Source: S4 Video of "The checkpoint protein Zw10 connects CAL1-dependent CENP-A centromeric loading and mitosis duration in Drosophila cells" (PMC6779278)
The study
The authors work with cultured Drosophila S2 cells and ask how loading of CENP-A, the histone H3 variant that marks centromeres, is regulated and whether it is related to progress through mitosis. CAL1 is the dedicated chaperone that loads CENP-A.

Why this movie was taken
It shows a cell from a stable line carrying CAL1-V5 under a copper-inducible metallothionein promoter. CAL1-V5 was induced with 100 µM CuSO4 for 24 h before imaging, so this is the CAL1 overexpression condition; a companion movie shows the non-induced control. The cells also express H2B-GFP, which marks chromatin, and mCherry-Tubulin, which marks microtubules and the mitotic spindle. The colours are not stated in the caption; green appears to be H2B-GFP and grey mCherry-Tubulin. Single panel, widefield DeltaVision microscope, 60X objective, 25°C, z stacks with 1 µm steps. Frames are 3 min apart; imaging ran for 16 h, and this clip covers 0 to 30 min on the printed clock. Scale bar 5 µm.

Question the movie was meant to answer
In a cell overexpressing CAL1, how do the chromatin and microtubules behave during division, and how long does mitosis take?

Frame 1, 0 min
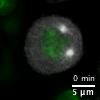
This Drosophila S2 cell is in prophase, preparing its chromosomes and two spindle poles but not yet building a spindle. mCherry-Tubulin is concentrated at two compact centrosomes about 5 µm apart, both on the same side of the nucleus, so they have separated but are not yet opposite each other. Their brightness suggests they have matured, recruiting pericentriolar material that nucleates more microtubules; the remaining tubulin is mostly diffuse in the rounded cytoplasm. H2B-GFP still fills a broad nuclear territory with a few denser patches, consistent with early condensation. Tubulin looks weaker there, so the nuclear envelope is probably still largely a barrier, though out-of-focus light makes this uncertain.

Normally, CAL1 deposits CENP-A at centromeres, and that chromatin supports the kinetochores that bind spindle microtubules. Unattached kinetochores keep the spindle checkpoint active, delaying anaphase until the chromosomes are attached. Here the cell has had 24 h of copper-induced CAL1-V5, and the movie asks whether excess loading factor changes the pace or fidelity of division. CAL1 and CENP-A are not labelled, so any effect must be read from chromosome behaviour, spindle form and the time from this stage to anaphase, against the non-induced control.

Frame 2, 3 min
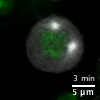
The cell is still in prophase, and the main advance is in its centrosomes, which are nucleating more microtubules. Both tubulin foci are brighter, and the one beside the nucleus now has short fibres fanning along the nuclear edge and toward the cortex. This fits continued recruitment of γ-tubulin and pericentriolar material, as mitotic kinases drive maturation in other fly cells.

The two centrosomes shifted around the nucleus in the same direction but gained little separation (about 5.5 to 6 µm in projection), remaining roughly a quarter-turn apart. Dynein at the envelope or cortex could pull the asters this way, though rotation of the whole cell would look similar.

H2B-GFP has become more finely textured, consistent with progressing condensation, but no discrete chromosomes are resolved. A small chromatin-free gap may be the nucleolus. With no microtubules clearly crossing the nucleus, the spindle has not formed, so any CAL1 effect on attachment cannot be judged yet.

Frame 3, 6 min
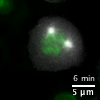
The cell has probably entered prometaphase: the nuclear barrier has failed, so cytoplasmic tubulin now mixes with the chromosomes. mCherry-Tubulin over the chromatin was about two thirds of the cytoplasmic level at 3 min and is now slightly above it, so the dark nuclear zone has vanished. That points to envelope opening more firmly than the microtubules do: both asters remain compact, and only short fibres, clearest as two diverging from one centrosome, reach toward or over the H2B-GFP. Overlap in depth could mimic entry of those fibres, but would not easily explain the loss of tubulin exclusion. The presumed nucleolar gap is also gone.

The chromatin territory has shrunk from about 6 to 5 µm across, consistent with further condensation and perhaps loss of nuclear tension. The centrosomes have moved inward, to about 4.7 µm apart in projection. Without an intact nucleus between them, pulling by captured microtubules or minus-end motors could draw them in, but tilt in depth would also shorten the distance.

The poles still sit on one side, so there is no bipolar spindle. Envelope opening between 3 and 6 min gives a starting point for timing mitosis; kinetochore attachments are not resolved, so no CAL1 effect is evident.

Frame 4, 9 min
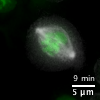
The cell has built a bipolar spindle within 3 min and is now in prometaphase, with its chromosomes inside the spindle but not yet aligned. Both centrosomes moved apart around a nearly stationary chromatin mass, nearly doubling their separation from about 4.8 to 9 µm in projection. Sliding of antiparallel microtubules by kinesin-5 (Klp61F) probably drove this, perhaps with cortical dynein; a change in tilt could account for part of it.

The mCherry-Tubulin foci have dimmed while fibres fill both half-spindles, and a curved bundle runs from pole to pole beside the chromatin. This fits growth of spindle microtubules, some probably nucleated near chromatin or by augmin. Tubulin now clearly threads through the H2B-GFP, strengthening the case that the nuclear envelope had opened by 6 min.

H2B-GFP forms brighter, denser clumps, consistent with condensation, but they remain spread along the spindle. Some attachment is likely, though kinetochores are unlabelled. Excess CAL1 has not prevented spindle assembly here.

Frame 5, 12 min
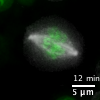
The cell is still in prometaphase, strengthening its spindle while its chromosomes spread out within it and are not yet gathered at the equator. Its poles have moved apart from about 9 to 10.5 µm in projection, less than in the previous interval, and the spindle axis has turned by roughly 15°. Continued kinesin-5 sliding and dynein pulling on astral microtubules could explain this, though tilt may contribute.

mCherry-Tubulin now forms thicker bundles converging on each pole, some running between chromatin masses. The bowed peripheral bundle has faded but is still traceable as a faint arc around the outlying chromatin, so those chromosomes lie beside the main bundles yet inside the spindle's outer microtubules. This fits bundling and stabilisation of microtubules, probably including kinetochore fibres.

H2B-GFP now resolves into looped, arm-like strands, a sign of further condensation. The chromatin spreads 6 to 7 µm across the spindle and has not shortened along the axis, remaining about 5 µm deep. Chromokinesins may be pushing arms outward while kinetochores are only starting to draw centromeres inward. No plate or sister separation is visible, so anaphase has not begun 6 to 9 min after probable envelope opening.

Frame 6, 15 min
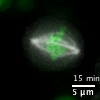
The cell is in mid to late prometaphase, gathering its chromosomes toward the equator as fibre bundles form in a spindle that has stopped lengthening. The poles remain about 10.5 µm apart in projection, and the axis has turned only a few degrees. Outward sliding by kinesin-5 is probably now balanced by inward forces, such as kinesin-14 (Ncd) and chromosome tension.

mCherry-Tubulin has resolved into discrete bundles. The thickest run from one pole into the middle of the chromatin, so some are probably kinetochore fibres, although bridging bundles would look similar.

H2B-GFP is more compact along the axis, about 4 µm deep instead of 5, and the mass that lay outside the main bundles now largely overlaps the spindle. This fits congression, though the plate is still ragged. One arm projects beyond the spindle edge, perhaps pushed by chromokinesins such as NOD, or belonging to an unaligned chromosome.

Sisters have not separated 9 to 12 min after probable envelope opening. Excess CAL1 has not blocked congression here, but its effect on timing needs the control.

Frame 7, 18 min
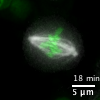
The cell is still in late prometaphase, with most chromosomes converging on the equator but no complete metaphase plate. The H2B-GFP core has narrowed to about 3 µm along the spindle axis, yet arms now reach out of it toward both poles, so the whole mass spans about 5 µm. Uneven pulling on kinetochores or chromosome oscillations probably explain these extensions. Early anaphase is less likely, since the core has not split into two matching sets.

Chromosome arms are better resolved as parallel strands, and the one outside the spindle is now a straight rod about 2 µm long. It has stayed near the equator, so its centromere may be attached within the spindle while its arm lies free.

mCherry-Tubulin bundles are broader and brighter in both half-spindles, consistent with kinetochore-fibre maturation, while pole separation remains near 10.5 µm. Incomplete alignment 12 to 15 min after probable envelope opening could keep the checkpoint active, but whether this is unusually slow needs the control.

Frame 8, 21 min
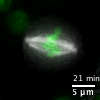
The cell is approaching metaphase: chromosome arms that strayed toward the poles have been partly drawn back to the equator, and the sisters are still together. The H2B-GFP mass has shortened modestly along the spindle axis, from about 5 to 4.6 µm, mainly because the arms pointing toward one pole retracted; short spikes remain, so the plate is still uneven. This supports the earlier reading of oscillation or late congression over early anaphase. Kinetochore-fibre length changes, with chromokinesins pushing on arms, probably bring this about.

mCherry-Tubulin bundles now run as two clearer groups from each pole into the chromatin, as expected of maturing kinetochore fibres. Pole separation has barely changed, at about 11 µm, and the axis has turned only some 6°, so spindle forces look near balance.

The arm outside the spindle remains, now broader and joined to dense chromatin at the spindle edge, favouring a centromere held near the equator. Anaphase has not begun 15 to 18 min after probable envelope opening; checkpoint signalling may persist, but attachment is unlabelled.

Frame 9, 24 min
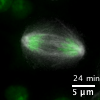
The cell has entered anaphase: its sister chromatids have separated and nearly reached opposite poles within one interval. This implies that the checkpoint was satisfied and APC/C let separase cut cohesin soon after 21 min, so any full metaphase was brief and fell between frames.

H2B-GFP now forms two masses about 8 µm apart, with arms trailing toward the equator on leading centromeres. Kinetochore fibres have shortened (anaphase A), probably through depolymerisation by kinesin-13s KLP10A and KLP59C. The poles have also separated from about 11 to 13 µm (anaphase B), as expected if KLP61F slides interpolar microtubules outward. mCherry-Tubulin fibres span the cleared midzone, and longer astral fibres extend toward the cortex; no furrow is visible yet.

No chromatin remains where the stray arm lay, and no lagging chromosome or bridge is resolved, so that chromosome has presumably segregated too, although it cannot be followed individually across the 3 min gap. Anaphase began 15 to 21 min after probable envelope opening, so excess CAL1 causes no obvious arrest here; judging faster or slower timing needs the control.

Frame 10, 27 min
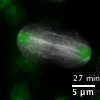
The cell has completed chromosome segregation and is in late anaphase or early telophase, elongating as its spindle becomes a central spindle. The H2B-GFP masses moved from about 8 to 13.5 µm apart, center to center, and now lie against opposite ends of the cell. The cell itself lengthened from about 14.5 to 16.5 µm and narrowed. Elongation therefore accounts for only part of this; further poleward movement and retraction of the trailing arms must supply the rest.

Each chromatin set is now a smooth, rounded mass about 3 µm across, probably clustering before nuclear envelope reassembly. No chromatin bridge or laggard is resolved.

mCherry-Tubulin has left its bright polar caps, consistent with kinetochore-fibre disassembly and declining centrosomal nucleation, and now fills the midzone. The brightest bundle dims at the equator, possibly where Feo and the centralspindlin complex crowd overlapping plus ends, though a gap between bundles would look similar. At the same level the tubulin-filled cytoplasm has a shallow waist, some 10–20% narrower than the lobes beside it, so furrow ingression has probably just begun. Excess CAL1 has not visibly impaired segregation in this cell.

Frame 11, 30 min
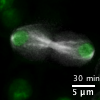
The cell is in telophase with cytokinesis under way: its shallow waist of 27 min has deepened into a clear furrow. The tubulin-filled cytoplasm at the neck has narrowed to roughly 3.5–5.5 µm, an upper limit because out-of-focus haze widens it, against about 6–8 µm in the lobes. A RhoA (Rho1)-driven actomyosin ring, positioned by Pavarotti, Tumbleweed and Pebble, probably powers this, as in other fly cells. Furrowing has gathered the midzone's mCherry-Tubulin into one dense bundle, about 2 µm wide, through the neck. A dimmer band still crosses it at the equator, favouring the earlier overlap-zone interpretation over a chance gap.

The cell lengthened from about 16.5 to 19 µm, while the chromatin masses separated only from 13.5 to 14.5 µm. H2B-GFP now fills rounder, slightly larger, smooth-edged nuclei, consistent with envelope reassembly and early decondensation. Tubulin foci behind both nuclei weaken my suggestion that centrosomal nucleation had declined; the centrosomes may have been out of focus.

This CAL1-overexpressing cell began furrowing about 18–24 min after probable envelope opening, without visible missegregation. Abscission is not shown, and one cell cannot establish whether CAL1 changed the timing.

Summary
A dividing cell uses centrosomes to organise microtubules and kinetochores to attach chromosomes to them, while the spindle checkpoint holds back anaphase until attachment is adequate. This S2 cell was in prophase at 0–3 min, its two centrosomes brightening with mCherry-Tubulin on one side of the nucleus. The nuclear envelope probably opened between 3 and 6 min, when tubulin stopped being excluded from the chromatin. By 9 min the poles had moved apart around the chromosomes into a bipolar spindle, probably driven by kinesin-5. Microtubule bundles thickened from 12 min, and from 15 to 21 min most chromosomes gathered at the equator, with some arms transiently stretched poleward. Sister chromatids separated between 21 and 24 min, implying checkpoint release and cohesin cleavage. The spindle and cell then elongated, and by 27 min the H2B-GFP masses had reached opposite ends of the cell and a shallow waist had appeared. At 30 min a clear furrow had gathered the midzone microtubules into one bundle between two rounded nuclei. Abscission is not shown.

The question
The movie answers this for one cell. This CAL1-overexpressing cell built a bipolar spindle (9 min), congressed most chromosomes (15–21 min), segregated them without a resolved bridge or laggard (24–27 min) and furrowed (27–30 min). Anaphase began 15–21 min after probable envelope opening, the range reflecting 3 min sampling of both events. Excess CAL1 therefore did not block division or cause a long arrest here. Judged the same way, the non-induced companion cell (S3 Video) opened its envelope at about 3–6 min and entered anaphase at 27–30 min, an interval of 21–27 min; a control-dsRNA cell with the same reporters (S9 Video) gave about the same, although it began with extra poles. The comparison points to a shorter, not longer, mitosis with excess CAL1, by roughly 6 min. It rests on one chosen cell per condition, and the ranges touch, so many cells are needed. In S2 cells new CAL1 reaches centromeres in prophase and new CENP-A in metaphase (PMC3093364), so mitotic timing and loading could be linked, but neither protein is visible here.

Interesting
1. The centrosomes were still on one side when the envelope probably opened, then separated within 3 min (6–9 min), whereas the non-induced companion cell already had its centrosomes on opposite sides of the nucleus in prophase. Bipolarity may arise mainly after envelope opening in this cell. Confidence is moderate, since tilt could contribute, and the difference may be ordinary variation between cells. Three-dimensional centrosome tracking with an envelope marker in many induced and control cells, with and without Klp61F depletion, would test it.

2. The plate looked ragged, with an arm outside the spindle, as late as 21 min, yet sisters were far apart at 24 min; the two control cells had more compact chromatin in their last frame before anaphase. Centromeres may have been bi-oriented while arms lay free, or the checkpoint may have been satisfied early. The rapid transition is certain; its cause is a guess. Faster imaging of CENP-A, Mad2 or BubR1, and a checkpoint challenge with colchicine in induced and control cells, would separate these.

3. A dim band crossed the brightest midzone bundle at the equator at both 27 and 30 min. It may be the antiparallel overlap, where packed proteins exclude light or tubulin is less labelled, or a real gap in microtubules. Confidence is low to moderate. Co-imaging Feo or Pavarotti with tubulin, or electron microscopy, would decide.

